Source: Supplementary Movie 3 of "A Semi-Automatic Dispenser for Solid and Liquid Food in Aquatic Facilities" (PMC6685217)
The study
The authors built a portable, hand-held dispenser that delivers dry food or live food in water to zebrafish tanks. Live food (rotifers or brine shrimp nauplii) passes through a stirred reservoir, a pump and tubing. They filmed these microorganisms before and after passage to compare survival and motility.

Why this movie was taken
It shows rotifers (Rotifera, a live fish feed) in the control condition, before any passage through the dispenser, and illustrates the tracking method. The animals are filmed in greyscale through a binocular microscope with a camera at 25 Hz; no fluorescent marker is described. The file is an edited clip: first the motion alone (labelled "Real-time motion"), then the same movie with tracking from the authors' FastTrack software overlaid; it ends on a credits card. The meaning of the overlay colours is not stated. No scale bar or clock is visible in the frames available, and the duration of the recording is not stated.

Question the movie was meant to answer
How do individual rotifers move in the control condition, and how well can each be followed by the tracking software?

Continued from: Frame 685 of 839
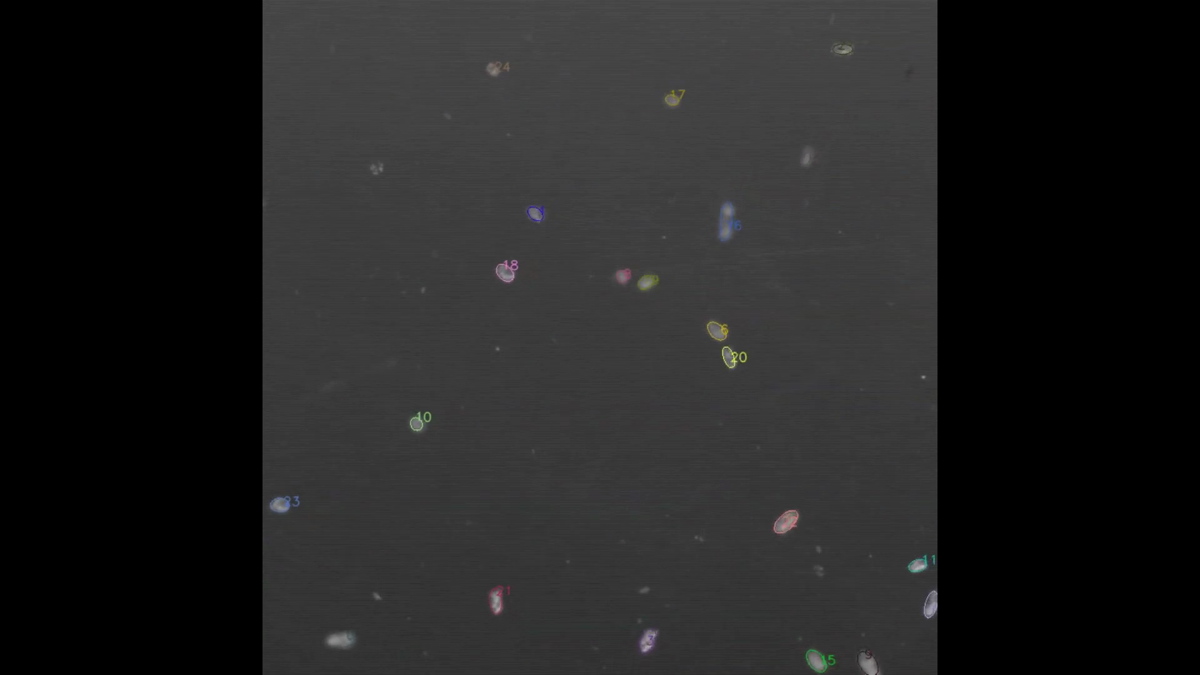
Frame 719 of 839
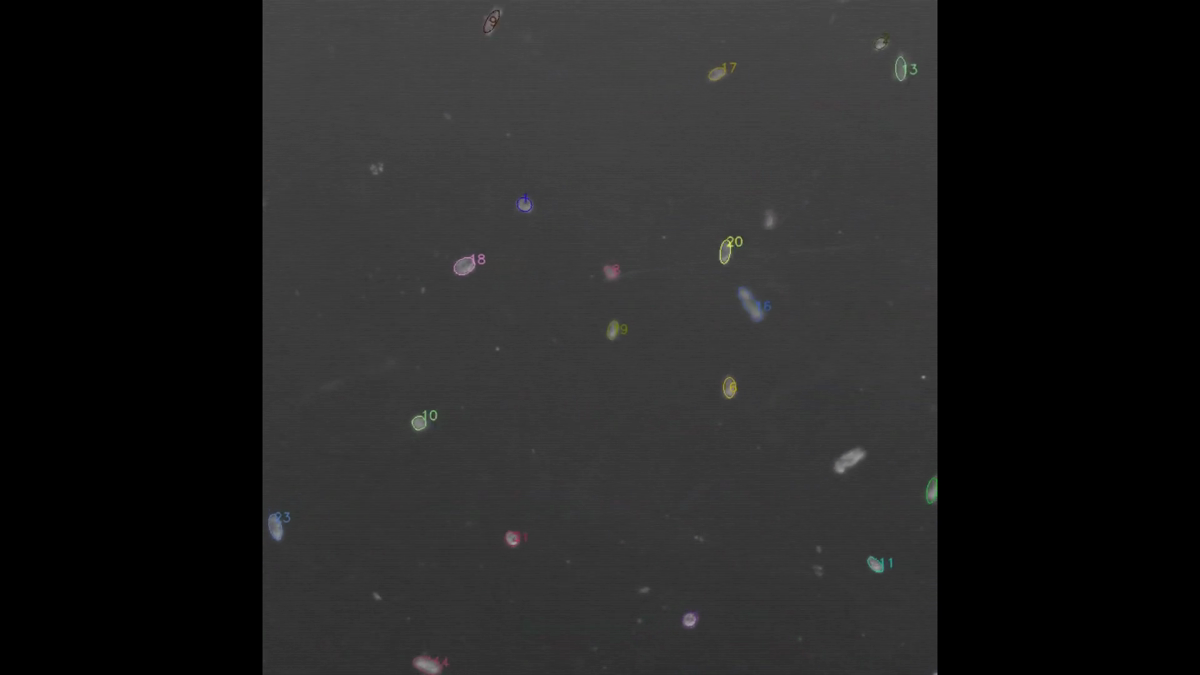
Rotifers 6 and 20 pass through a near-complete overlap and keep swimming, so their close approach was a crossing and not a bond. They merge under one outline, then emerge on opposite sides, with 20 still heading up and 6 down, as before. Rotifer 20 next passes 16; both lose outlines while crowded and regain the same numbers. Rotifer 20 covers about three body lengths, near two and a half per second if 25 Hz holds. The two-lobed 16 covers somewhat less ground, which would fit the drag of an egg but proves nothing.

The long body 22 swims steadily up and right, soon untracked again, with a smaller lobe trailing, so an egg is plausible there. Rotifer 21 and another near the bottom round as they slow, by tipping or retracting, while 19 leaves its slower neighbour 8.

Old numbers now pass to new animals repeatedly. Number 9 leaves at the bottom and within moments marks a swimmer entering at the top; 13, which had left at the bottom, also reappears at the top. Rotifer 15 exits below, and a matching outline soon appears on a distant newcomer at right. None of these jumps is possible for one rotifer. Rotifer 10 barely shifts.

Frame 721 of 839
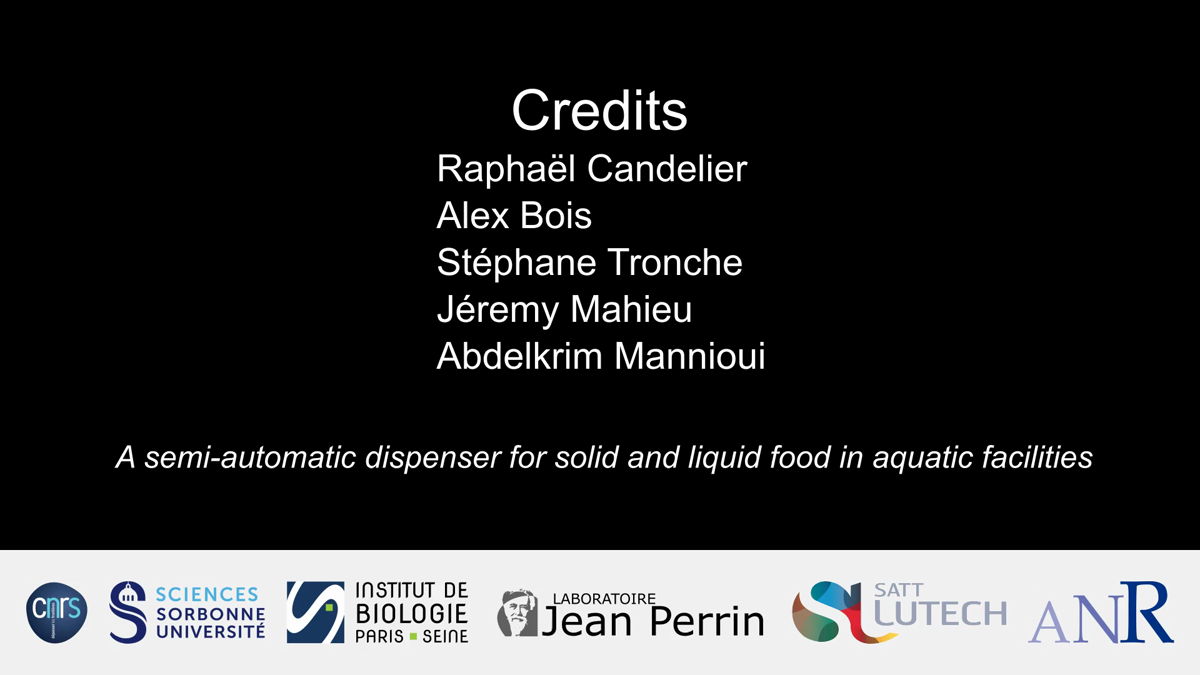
The rotifers are no longer in view, because the recording ends here and a credits card follows, so this interval shows no further behavior. In the last tracked view they were still spread through the field, at varied headings and in both lengthwise and rounded profiles.

Taken together, these unhandled animals set a vigorous baseline. Lengthwise swimmers move corona-first, typically at about one and a half to two and a half body lengths per second if 25 Hz holds, steer independently, and alternate travel with reversible pauses. Close encounters mostly end in separation. Rotifer 10 barely traveled on its own, but it kept rocking at about 1.4 cycles per second while debris stayed still. It is therefore more likely alive and end-on, perhaps attached, than inactive.

The software follows isolated swimmers well, but it drops some large or merged silhouettes and reassigns numbers at the edges. Track length therefore should not be read as survival, and the comparison with pumped rotifers is not shown here.

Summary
Rotifers swim by beating the cilia of the corona at the head, and drag stops them almost at once when thrust ceases, so sustained travel reports working cilia. The cilia themselves are not resolved here. From frames 75 to 417, about fifteen to twenty unhandled animals swam on independent courses while small specks stayed put, ruling out common drift. Lengthwise animals advanced along their long axes at roughly one and a half to two and a half body lengths per second, if 25 Hz holds. Others became round and slow, then lengthened and left, as the small ring-shaped animal did by frame 315. Two animals were already joined when they came into view (by frame 111), showed a gap from about frame 303 and had separated completely by frame 417. In the tracked section (frames 419–719), which continues the same swimming, the animals kept cruising, turning and passing one another, including a near-complete overlap of 6 and 20 by frame 719. Rotifer 10 stayed round and barely traveled, but it rocked at about 1.4 cycles per second, so it was probably alive and end-on. A cluster of granules at upper left never moved and is probably debris or remains. Credits replaced the animals by frame 721.

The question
The movie answers this partly. It shows clearly that most control rotifers swim vigorously and steer individually, alternating travel with reversible pauses (frames 119–417, 529–719). Tracking is good for isolated swimmers, including some, such as 0 and 12, whose marks are nearly as grey as the scene. It survives several crossings: 6 and 15 kept their numbers at frame 549, 15 and 20 at 617, and 16 and 19 at 635. It drops merged or large silhouettes (18 at about 513–527, 16 and 22 repeatedly), which fits the software's upper area limit [PMC7904165]. It also reassigns numbers at the edges: 11 at frames 553 and 669, 13 at 691 and 9 at 709 each jump farther than any rotifer here could swim. Depth movement is invisible in these two-dimensional tracks. No tracking error rate, physical scale or pumped group is shown, so absolute speed, overall accuracy and the effect of the dispenser stay open.

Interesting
First, two rotifers stayed joined while swimming for about eight seconds if 25 Hz holds, folded and swung about a local contact, then parted as a third swam across them (frames 111–303). A rod of debris they passed was there beforehand and did not hold them; one partner later trailed a thin projection, probably its foot. Temporary foot adhesion is plausible. In another rotifer, Brachionus calyciflorus, dense cultures form swimming chains of two to six animals that last seconds to minutes [PMC8376037]; mating contact is also possible. I am fairly confident they were linked, but not of the cause. High-magnification imaging of foot and contact, with sexing of pairs at several densities, would test it.

Second, some long swimmers carried a rounder trailing lobe (16 and 22, frames 549–719), perhaps females with eggs. Confidence is moderate for 16 and lower for 22. Isolating such animals, checking for eggs and comparing their speeds with eggless females would test this and any drag cost.

Third, slowing often came with rounding, then reversed (frames 233, 315, 593, 685). I favor tipping through depth, with moderate confidence; the steady rocking of round rotifer 10 fits an end-on animal rolling as its corona beats. Head and foot retraction is the alternative. Two-view or three-dimensional high-speed imaging that resolves the cilia would separate them.

